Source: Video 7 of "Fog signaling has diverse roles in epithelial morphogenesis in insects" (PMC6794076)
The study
The authors knock down components of the Fog signaling pathway by RNAi in embryos of the beetle Tribolium castaneum, and film or fix the embryos to test what the pathway does in early development. In Drosophila, Fog is a secreted ligand that acts through cell-surface receptors and the G protein subunit Concertina (Cta) to promote myosin contractility at the apical side of cells.

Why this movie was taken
It is part of the description of embryos in which Tc-cta, the beetle gene for Cta, is knocked down (the text describes parental RNAi for this set of experiments). The embryo carries a LifeAct-GFP transgene (green), which labels filamentous actin. Single panel: maximum intensity projection of one egg hemisphere, anterior left, ventral down. The printed clock runs from 0 to 480 min; many frames in the file are repeats (about 52 of 186 are distinct). Imaged at room temperature, according to the methods for this line. No scale bar is seen in the frames supplied.

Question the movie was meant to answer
How do the cells and tissues of the embryo change shape and position over time when Tc-cta is knocked down?

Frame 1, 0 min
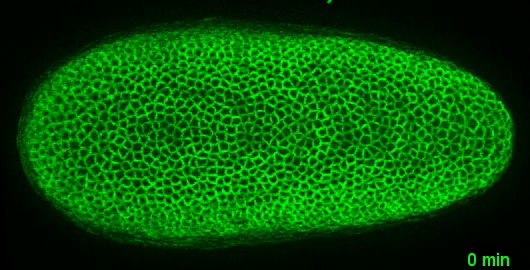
The embryo is at the uniform blastoderm stage, with a single layer of cells, or nearly finished cells, wrapped around the yolk. LifeAct-GFP marks F-actin at their cortices, drawing a continuous mesh of small, rounded-polygonal outlines of similar size from anterior to posterior. No wide-celled anterior domain, condensed ventral tissue, furrow or fold is visible, so regional fates are not yet expressed as shape. This surface projection cannot show whether the cells have closed off from the yolk basally.

In normal Tribolium development, the anterior and dorsal cells become serosa, an extraembryonic covering that flattens and spreads. The remaining cells form the germ rudiment, which condenses ventrally and toward the posterior. The mesoderm internalizes ventrally, the posterior pole invaginates, and the amniotic fold and serosa close over the embryo at the serosal window.

These movements probably combine local pulling by actomyosin with cell flattening, rearrangement and tissue-wide flow. Cta would relay Fog reception to myosin, as in Drosophila, so its knockdown tests which movements need that signal: apical constriction and infolding should suffer most if the role is conserved, while serosal spreading could proceed independently. The even sheet here shows that Tc-cta depletion has not prevented an orderly surface actin lattice, and gives the baseline for later change.

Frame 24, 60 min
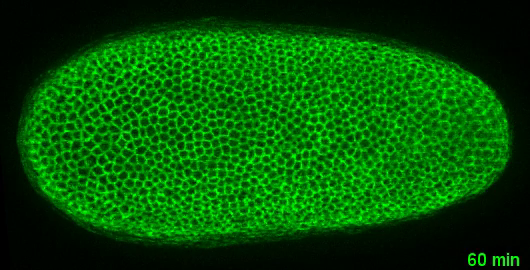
The blastoderm begins to lose its uniformity along the anterior-posterior axis, with the change starting in the posterior cells. LifeAct-GFP outlines near the posterior pole are slightly less sharp by 20 min, and by 60 min much of the posterior half has thinner, patchier cortical lines with a hazier signal across the cell faces. Anterior cells keep crisp, rounded-polygonal outlines, and cell density does not change in either region, so no division has begun.

Posterior cells may be shifting F-actin from their junctions to a broader apical or medial pool, perhaps as they become taller, but a change in their depth would blur the projection similarly. The wild-type LifeAct-GFP embryo of the same study shows the same posterior softening before its rudiment divides, so this early difference does not appear to need Cta.

Tissue movement is just starting. Cells hold their places at first, but from 40 to 60 min the dorsal mid-trunk drifts backward and ventrally together, by about half a cell diameter, while anterior and posterior cells hardly move. The posterior pole becomes slightly blunter, without a pit, fold or furrow, so it is too early to judge infolding.

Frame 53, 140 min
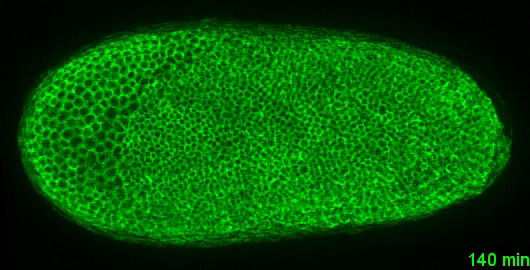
The blastoderm now resolves into two tissues: an anterior-dorsal cap of wide, polygonal cells, the presumptive serosa, and a germ rudiment of much smaller, crowded cells. Their border is oblique, with serosa reaching farther back dorsally. Before this, from 60 to 80 min, the dorsal mid-trunk slides backward by more than half a cell diameter.

The rudiment probably gets its small cells by a round of division that the serosa skips. At about 100 min, patches of tiny cells sit among larger, rounded ones with uneven cortical F-actin, somewhat ahead in the mid-trunk, and by 120-140 min nearly the whole rudiment is fine-grained. Cell density rises about 1.5-fold between 80 and 140 min in the rudiment but stays level in the anterior cap; the smallest cells are hard to resolve, so this may undercount a full doubling, and apical narrowing could add to it. In normal Tribolium too, the serosa spreads without dividing (PMC7645651).

The posterior pole flattens away from the eggshell by about one cell diameter at 80 min. From 120 min its ventral half bulges back out to the eggshell while its dorsal half stays retracted, leaving a step-like notch between them by 140 min. In the wild-type embryo of this study the pole retracts as one broad front, so the bulge may be posterior tissue that is not being held inward. Serosa-rudiment patterning evidently survives Tc-cta depletion.

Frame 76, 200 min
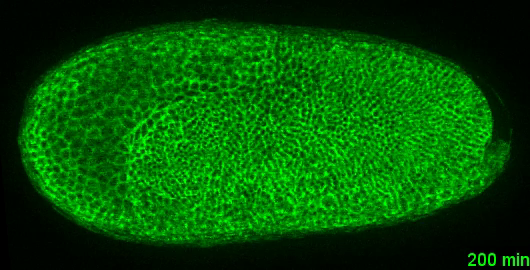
The serosa is now spreading dorsally and posteriorly while the germ rudiment draws down toward the ventral side. Their border barely moves at its anterior end, but its dorsal arm sweeps back and down, so wide cells come to lie over much more of the dorsal flank. Anterior serosal cells lose their crisp LifeAct-GFP outlines and dim, most likely because they are flattening and thinning their cortical F-actin.

From 160 min the border sharpens, and by 180-200 min cells along it are stretched parallel to it beside bright, nearly continuous F-actin lines. This suggests tension along the border; other work in Tribolium describes an actomyosin cable at the serosal edge, though myosin is not visible here.

Posterior rudiment cells become elongated and aligned in rows, consistent with tissue-wide strain or rearrangement. The posterior pole retracts further from the eggshell and its notch deepens slightly, but no clear invagination shows. Serosal spreading and rudiment condensation therefore proceed despite Tc-cta knockdown.

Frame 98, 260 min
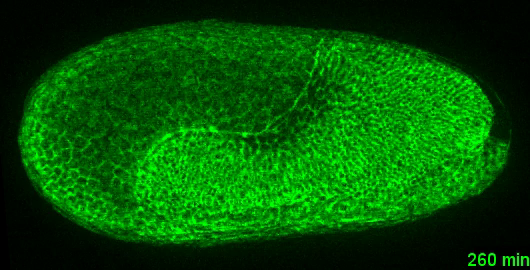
The serosal edge has consolidated into an F-actin cable as the serosa keeps spreading over the dorsal flank. By 220 min, broken border lines join into one nearly continuous LifeAct-GFP line. Its dorsal arm then moves posteriorly at a steady pace and its bend sinks ventrally, while the anterior end shifts only slightly. The straight, taut line, with bright foci by 260 min, suggests contractile tension, though myosin is not visible.

Central serosal outlines fade almost completely by 240-260 min, supporting further flattening. Just across the cable at the bend, rudiment cells become wider and dimmer, and farther dorsally they lengthen along the border. These are probably presumptive amnion and dorsal ectoderm, which normally thin as ventral and lateral ectoderm becomes columnar (PMC6047830); the ventral and posterior rudiment here stays tightly packed.

The posterior notch brightens but barely deepens, and no fold yet covers the rudiment. In the wild-type LifeAct-GFP embryo of the same study, a pit forms near the posterior end at about 200 min and a deep fold is present by 220 min, even though its rudiment divides no earlier. This embryo has spread its serosa over much of the dorsal flank without that fold, which fits infolding being the more Cta-sensitive step.

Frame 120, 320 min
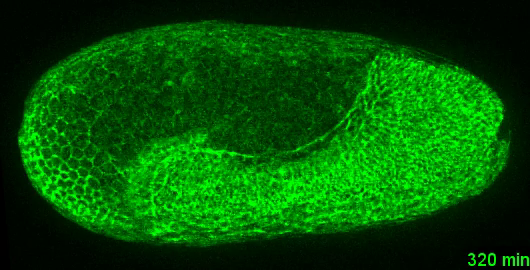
The germ rudiment is starting to fold at its head end. From 300 min a second bright LifeAct-GFP line lies along its anterior rim. By 320 min an inner arc has shifted back over the rudiment, while hazy, fine-grained tissue extends in front of it. This is probably an anterior amniotic fold, with the serosal edge drawn over the head and rudiment cells lying beneath, though tissue sliding under the serosa would look similar.

The serosa keeps spreading, and the cable's dorsal arm sweeps posteriorly, fastest after 300 min, as its curve smooths. The wide, dim cells beside it narrow into a thin strip, perhaps compressed or beginning to turn under. At the anterior pole, serosal cells regain crisp polygonal F-actin outlines, so their earlier dimming did not mean lasting cortical loss there.

The posterior dorsal lip moves back toward the eggshell and the notch becomes shallower. Rudiment tissue is probably being pushed backward instead of tucking in, which fits impaired posterior invagination after Tc-cta knockdown.

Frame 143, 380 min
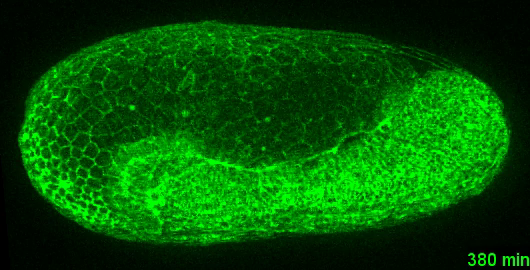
The serosa finishes clearing most of the dorsal flank, and its edge now seems to ride over the germ rudiment on the dorsal side too. The rudiment's dorsal corner draws back toward the posterior pole, quickly until 360 min and then hardly at all. The strip of stretched border cells disappears as a hazy fringe emerges beyond the cable's dorsal arm from 360 min. These cells have probably turned under or slid beneath the serosa, as amnion and dorsal ectoderm would. By 380 min the cable is kinked, with a dark gap behind one stretch, so cells just behind the edge may be starting to part.

At the head, hazy tissue extends farther forward and the inner arc breaks into bright F-actin foci, supporting a developing fold. Serosal LifeAct-GFP outlines return across much of the flank around very wide cells, so the earlier fading was partly reversible.

The posterior notch closes between 360 and 380 min, leaving a smooth pole that refills the eggshell. Rudiment tissue thus appears to stay at the surface there, consistent with impaired invagination, though closure over a hidden fold cannot be excluded. In the wild-type embryo of the same study, the serosa has closed ventrally over the rudiment by about this time, whereas here the window remains wide open.

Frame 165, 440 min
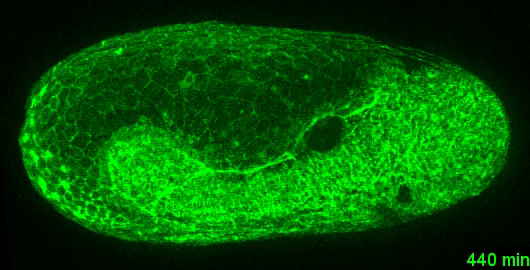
Serosal spreading has stopped and begins to reverse along the cable's dorsal arm, while the rudiment behind it is pulled into a new movement. The dark slit beside the cable more than doubles in area by 420 min relative to 400 min or nearly so, then rounds into an oval by 440 min. A bright F-actin strand still bounds it on the serosal side, with rudiment cells on the other. Border cells have probably parted or torn under strain, exposing yolk, though yolk bulging against thin tissue could look similar. The second Tc-cta embryo of this study also opens a gap beside its cable, at about 400 min, so this is not peculiar to one embryo.

From 400 min the bright cable and the gap slide back toward the head, by several cell diameters at 440 min, and the posterior rudiment drifts dorsally, about 11 px-equivalents or two of its small cell widths. The surrounding serosa hardly moves. The cable or rudiment is probably contracting against a stationary serosa. A smaller hole appears in the posterior-ventral rudiment by 440 min, after this dorsal drift has begun, so the drift may be stretching the tissue it leaves behind.

At the head, the inner arc gives way to a dense, rounded lobe, probably head tissue condensing beneath the serosa. Anterior serosal outlines blur again after 400 min and F-actin stays in scattered bright clumps. Posterior rudiment cells form a coarser mesh and remain exposed, with no covering posterior fold visible, consistent with failed posterior infolding.

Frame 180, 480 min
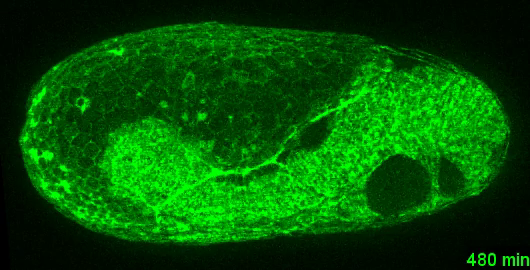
The posterior germ rudiment is coming apart as its ventral opening grows rapidly. The hole is about eight times larger in area by 460 min and nearly three times larger again by 480 min, while tissue just behind it thins and opens into a second hole. Only a narrow F-actin-rich bridge separates them, and their rounded margins suggest cells pulled apart under tension. LifeAct-GFP shows no strong contractile ring at either margin. The rudiment above the holes keeps moving dorsally and speeds up; because this movement began before the first hole appeared, it is more likely to be helping to pull the ventral tissue open than to be only a result of tearing. Weak cell cohesion or incomplete basal closure of the blastoderm could make the tissue fragile: other Tc-cta, Tc-fog and Tc-mist knockdown embryos in this study develop gaps already in the blastoderm. Imaging damage is also possible.

The gap at the serosal edge instead shrinks by about 40% as the bowed cable straightens and its dorsal arm continues to slip back toward the head. A new slit opens beneath the cable's ventral arm, so parting there continues, and a bright F-actin edge now runs from the cable across the base of the head lobe toward the ventral side, which supports the lobe lying beneath serosa. Scattered bright F-actin clumps and small round bodies appear in the serosa, perhaps rounding or dying cells. The posterior rudiment remains exposed without a visible covering fold.

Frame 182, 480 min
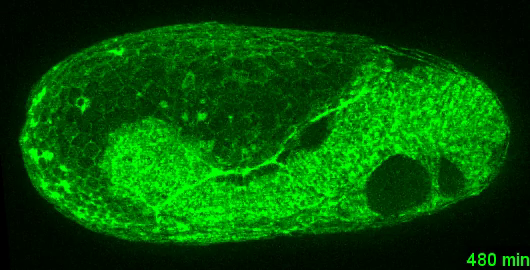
The embryo shows no new biology here: the clock stays at 480 min and the same time point is repeated, so the unchanged holes, cable and head lobe do not mean that tearing has stopped or the tissue has stabilised.

At this endpoint, the serosa covers most of the anterior and dorsal egg but has not closed ventrally. Its F-actin cable still borders a rudiment whose posterior remains exposed and perforated. Whether the holes would have spread or sealed is unknown.

Tissue patterning, serosal expansion and probable anterior folding therefore proceeded far after Tc-cta knockdown, while no clear posterior invagination appeared and the serosa stopped short of closure. The wild-type LifeAct-GFP embryo of the same study folds its posterior end by 220 min and closes its serosa by about 360-380 min, and a second Tc-cta embryo shares the missing posterior fold and the open serosa at 400 min. That fits a greater need for Cta in infolding, though so few embryos cannot establish it, or show that the tearing follows from that failure.

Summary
The beetle blastoderm normally divides into serosa, which flattens and spreads, and a germ rudiment, which condenses, folds inward and is covered. In this Tc-cta knockdown embryo, LifeAct-GFP shows an even cell sheet at 0 min. By 140 min it has resolved into a wide-celled anterior-dorsal serosa and a small-celled rudiment, probably after a division that the serosa skips. From 160 to 260 min the serosa spreads while the rudiment draws ventrally, and an F-actin cable forms along their border, probably under tension. From 300 min the head end appears to fold; by 440 min the head is a dense lobe on the serosal side of the cable, probably covered by serosa. The posterior pole behaves differently: its ventral part bulges out from 120 min, and the shallow notch above it never visibly deepens into an invagination and disappears by 380 min, leaving rudiment at the surface. Serosal spreading ends by about 400 min; the cable's dorsal arm then slips back toward the head and the posterior rudiment moves dorsally. An opening beside the cable appears from 380 min, and ventral-posterior holes appear at 440 min and enlarge more than twentyfold by 480 min.

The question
The movie answers this largely. It clearly shows serosal expansion, rudiment condensation and cable formation after Tc-cta knockdown (140, 320 and 440 min). Anterior folding is probable (320 to 480 min). The posterior pole only retracts and notches, then smooths over, and its tissue remains broadly exposed and finally perforates (320, 440 and 480 min). The same study's wild-type LifeAct-GFP embryo has a deep posterior fold by 220 min and a closed serosa by about 360-380 min, and a second Tc-cta embryo also lacks the posterior fold and is still open at 400 min. This fits a greater need for Cta in posterior infolding than in early spreading. With so few embryos and unknown residual Cta, it cannot say how consistent the defect is. A surface projection could miss a hidden fold, and mesoderm internalization cannot be judged because the ventral midline is not clearly in view.

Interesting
1. Rounded holes open in the posterior rudiment and beside the cable. Cta might be needed for cohesion or basal closure of blastoderm cells, with tension exposing weak spots; other Fog-pathway knockdown embryos in this study show gaps already in the blastoderm. The openings are clear; the cause is uncertain, and imaging damage is possible. Test with membrane and basal myosin markers in optical sections, unimaged knockdown siblings and laser cuts.

2. Serosal cortical F-actin outlines fade by 260 min, return from 300 min at the anterior pole and by 380 to 400 min around much wider flank cells, then blur again from 420 min while bright F-actin clumps remain or form. Cells may thin their cortex during stretch, rebuild it, then deteriorate. Focal depth could contribute. Test by following single cells with membrane and F-actin markers in three dimensions.

3. The posterior rudiment starts moving dorsally by 380 to 420 min, before the ventral holes are seen, and the cable's dorsal arm slips toward the head while the serosa around it stays still. Pulling by the cable or rudiment may stretch the ventral tissue until it tears, after which the movement speeds up. The order is clear but the force is a guess. Test by measuring recoil after cutting the cable or the rudiment, with and without Tc-cta knockdown.

